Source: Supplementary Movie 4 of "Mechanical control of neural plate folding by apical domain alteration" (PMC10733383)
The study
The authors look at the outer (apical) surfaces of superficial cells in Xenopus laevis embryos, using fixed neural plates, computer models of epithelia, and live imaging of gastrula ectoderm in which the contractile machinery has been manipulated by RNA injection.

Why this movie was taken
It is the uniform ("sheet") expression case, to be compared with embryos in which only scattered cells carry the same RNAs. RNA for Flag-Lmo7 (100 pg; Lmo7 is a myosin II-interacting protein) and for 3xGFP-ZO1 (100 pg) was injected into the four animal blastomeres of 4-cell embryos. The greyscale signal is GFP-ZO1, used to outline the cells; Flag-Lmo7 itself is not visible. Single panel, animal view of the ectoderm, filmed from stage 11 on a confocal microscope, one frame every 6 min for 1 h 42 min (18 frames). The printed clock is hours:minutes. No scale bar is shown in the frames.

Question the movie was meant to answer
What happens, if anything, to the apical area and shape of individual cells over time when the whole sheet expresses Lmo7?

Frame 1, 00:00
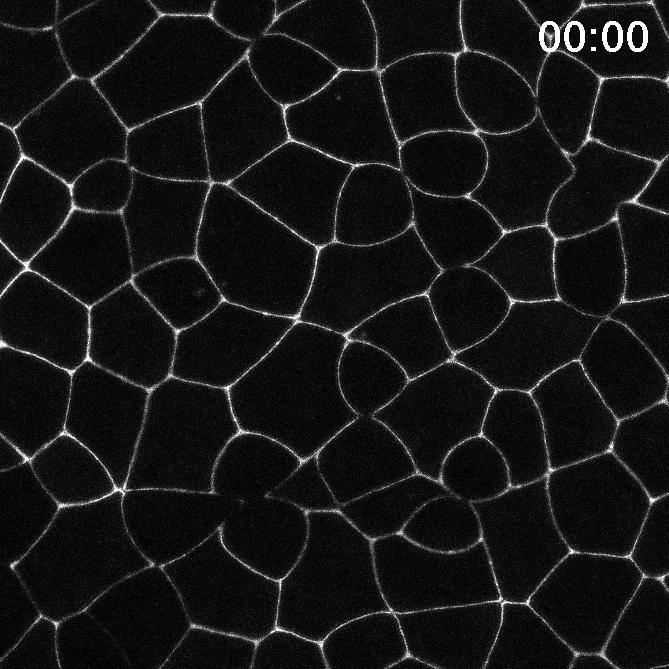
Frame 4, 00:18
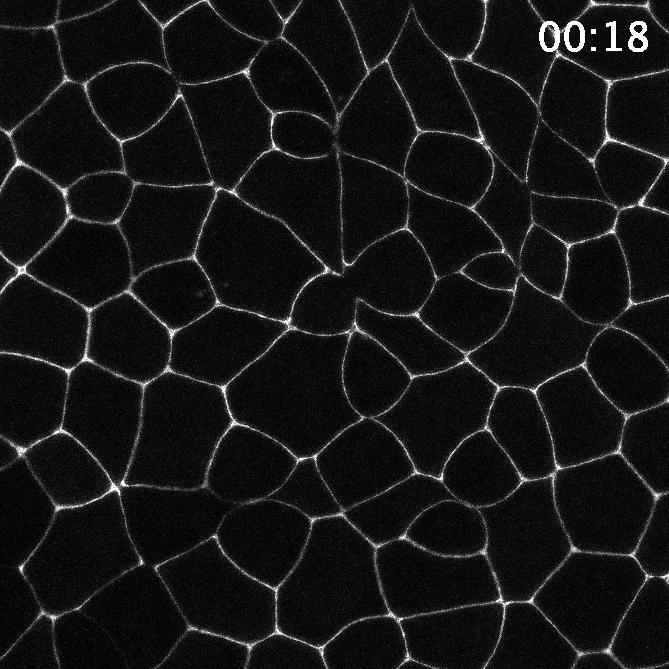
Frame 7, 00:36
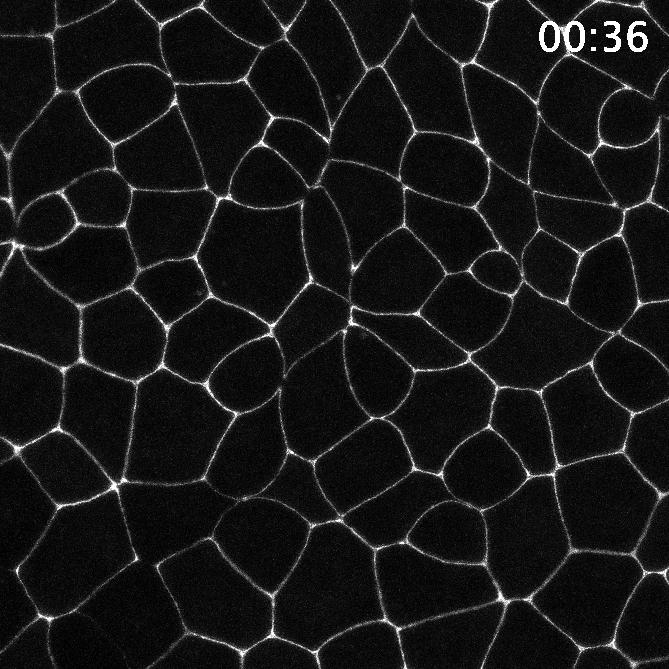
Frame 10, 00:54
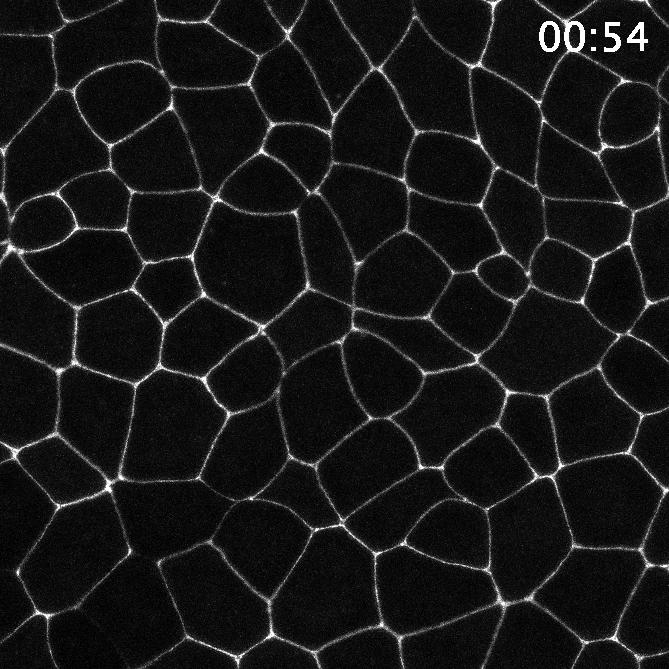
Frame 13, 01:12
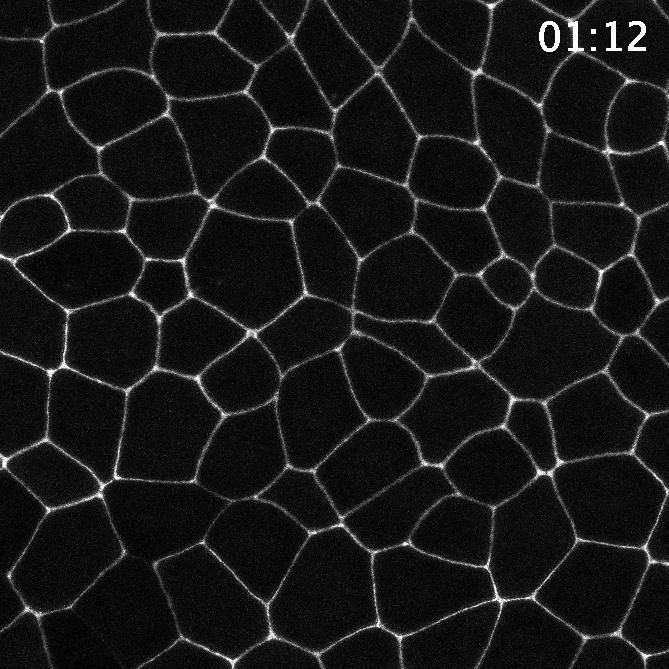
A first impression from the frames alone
The most constricting cell lengthens its newest junction while its other junctions shrink. At 00:00 to 00:12 the upper outer corner of this cell looks almost like a four-way vertex, with little or no measurable border to the outer neighbour. From about 00:18 that corner splits into two vertices. The border between them grows several-fold until about 01:12, then roughly holds, while the cell's other sides shorten and it loses most of its apical area. The earlier notes recorded only a slight lengthening of this side and treated the neighbour set as fixed. Constriction may therefore begin with, or just after, a vertex resolution. One edge escaping a general purse-string suggests either edge-specific tension or contraction driven by the medial apical cortex, with edge lengths following passively as the cell approaches a regular pentagon. A link between vertex resolution and the start of shrinkage is inferred from one cell.

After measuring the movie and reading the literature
A shrinking frog cell lengthens one short side
As one frog skin cell loses about 70% of its outer surface, its one very short side grows about six-fold while its other four shrink; the shortest side also grew in all four of the most strongly shrinking cells of this one embryo, and ordinary evening-out of cell shape is a possible but unproven reason.

The tests that would decide the mechanism (myosin on each side, ablation, the same measurement in control cells) cannot be done with these files. What follows is seen in one embryo, plus a crude model.

In this sheet of frog gastrula ectoderm expressing Lmo7, the cell that loses most apical area does lengthen one side. It falls to 0.30 of its area, the lowest of 40 tracked cells. Its left side grows from 6 to 38 px by 01:12 and then stays near 34, while the other four fall from 239 to 102 px in total, whatever the smoothing. The corner is already two vertices at 00:00, so whether this is a new junction is unknown. The behaviour is not unique: the shortest side grew in 4 of 4 cells with area ratio at or below 0.60, and in 4 of 6 non-dividing cells below 0.8.

The first reader reasoned that a side which lengthens has escaped a purse-string, pointing to edge-specific tension or medial contraction. That step does not follow. The cell began as a distorted pentagon and was close to regular at 01:06-01:18. All 7 tracked sides that began below 20 px and survived lengthened, four of them away from constricting cells. In a vertex model on the frame-1 polygons the side lengthened with no constriction at all, and at low stiffness also under uniform perimeter contraction.

Much also speaks against a complete account. Of 31 sides under 20 px, 19 dropped out before the end. The six surviving sides below 8 px all border a constricting cell, so sides this short have no comparison. No model run reached 34 px at the observed area; the best gave 24 and the stiffer ones 0.6-10. Cells 67 and 40 did not become regular. After 01:18 the focal side stops shrinking with the rest and its ZO1 stays flat, which may mean a spared junction or merely an unshortened one. Edge-specific tension is therefore unneeded but not excluded.

A trigger role for vertex resolution is not supported. The side grew before shrinkage became fast, but both were under way at frame 1. The link between very short sides and constriction depends on threshold and fades after controlling for size and side number. In the single Movie 2 cell judged by eye, a four-way corner resolves after most of the shrinkage.

Fig. 6b-c' shows this cell as constricting and 6h plots areas; I found no side-length analysis. Elongation of a side at a resolving vertex is known. It is a real but probably ordinary case.

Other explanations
1. Edge-specific low tension, about 20%. For: flat ZO1 and held length after f13; no model run reaches 34 px. Against: brightening of the other sides may be concentration on shortening; no myosin or force readout; a uniform model at low kp lengthens the side.
2. Medial apical contraction as the reason, about 12%. The one stand-in (low target area) left the side at 15.5 with others 43-57 (ratio 0.22, kp 0.1); at kp 1 the cell barely shrank (0.77). It is too crude to exclude medial myosin.
3. Vertex resolution triggers constriction, about 5%. For: area loss -46 px/frame over f1-6, then -226 over f6-13, with the side already growing; 7 of 8 cells below 0.8 touch a side under 8 px at f1, against 12 of 32 others (Fisher p 0.017; 0.046 at 12 px, 0.054 at 15, 0.65 at 20). Against: partial rho 0.22, p 0.17 after area and side number; cells 47 and 57 of the eight divide; both processes already run at f1; 1 of 1 cell judged in Movie 2 has the opposite order.
4. Artefact, under 1%.

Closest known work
Nearest opened: PMC5703647 (passages), fly notum: four-way vertices resolve by birth and elongation of a junction, and rising isotropic tension refines packing. Same: short junction elongates, packing orders. Differs: no constricting cells, another tissue. What is left as new: the per-side lengths in Lmo7 cells of this embryo, with one side growing as the cell shrinks.
PMC10733383 (source, opened): same cell, area loss and uniform perimeter model; no side analysis.
PMC12448316 (opened, passages): Xenopus ectoderm constriction with tricellular junction remodelling by Mrtfa, cells round up; no side tracking.
PMC6291457 (abstract only): amnioserosa junctions shorten in step with area; here one side does not.
PMC9188752 (original Lmo7 paper): not available, so not checked.

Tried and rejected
- A short side at f1 predicts constriction: threshold-dependent, lost after controlling for area and side number, includes dividing cells.
- First vertex-model script gave no output; rerun on a 29-cell patch with checked gradient.
- Focal track lost at f18, relinked by hand.
- Side tracking in Movies 2, 3, 5 not done numerically: low contrast, focus or missing outlines.

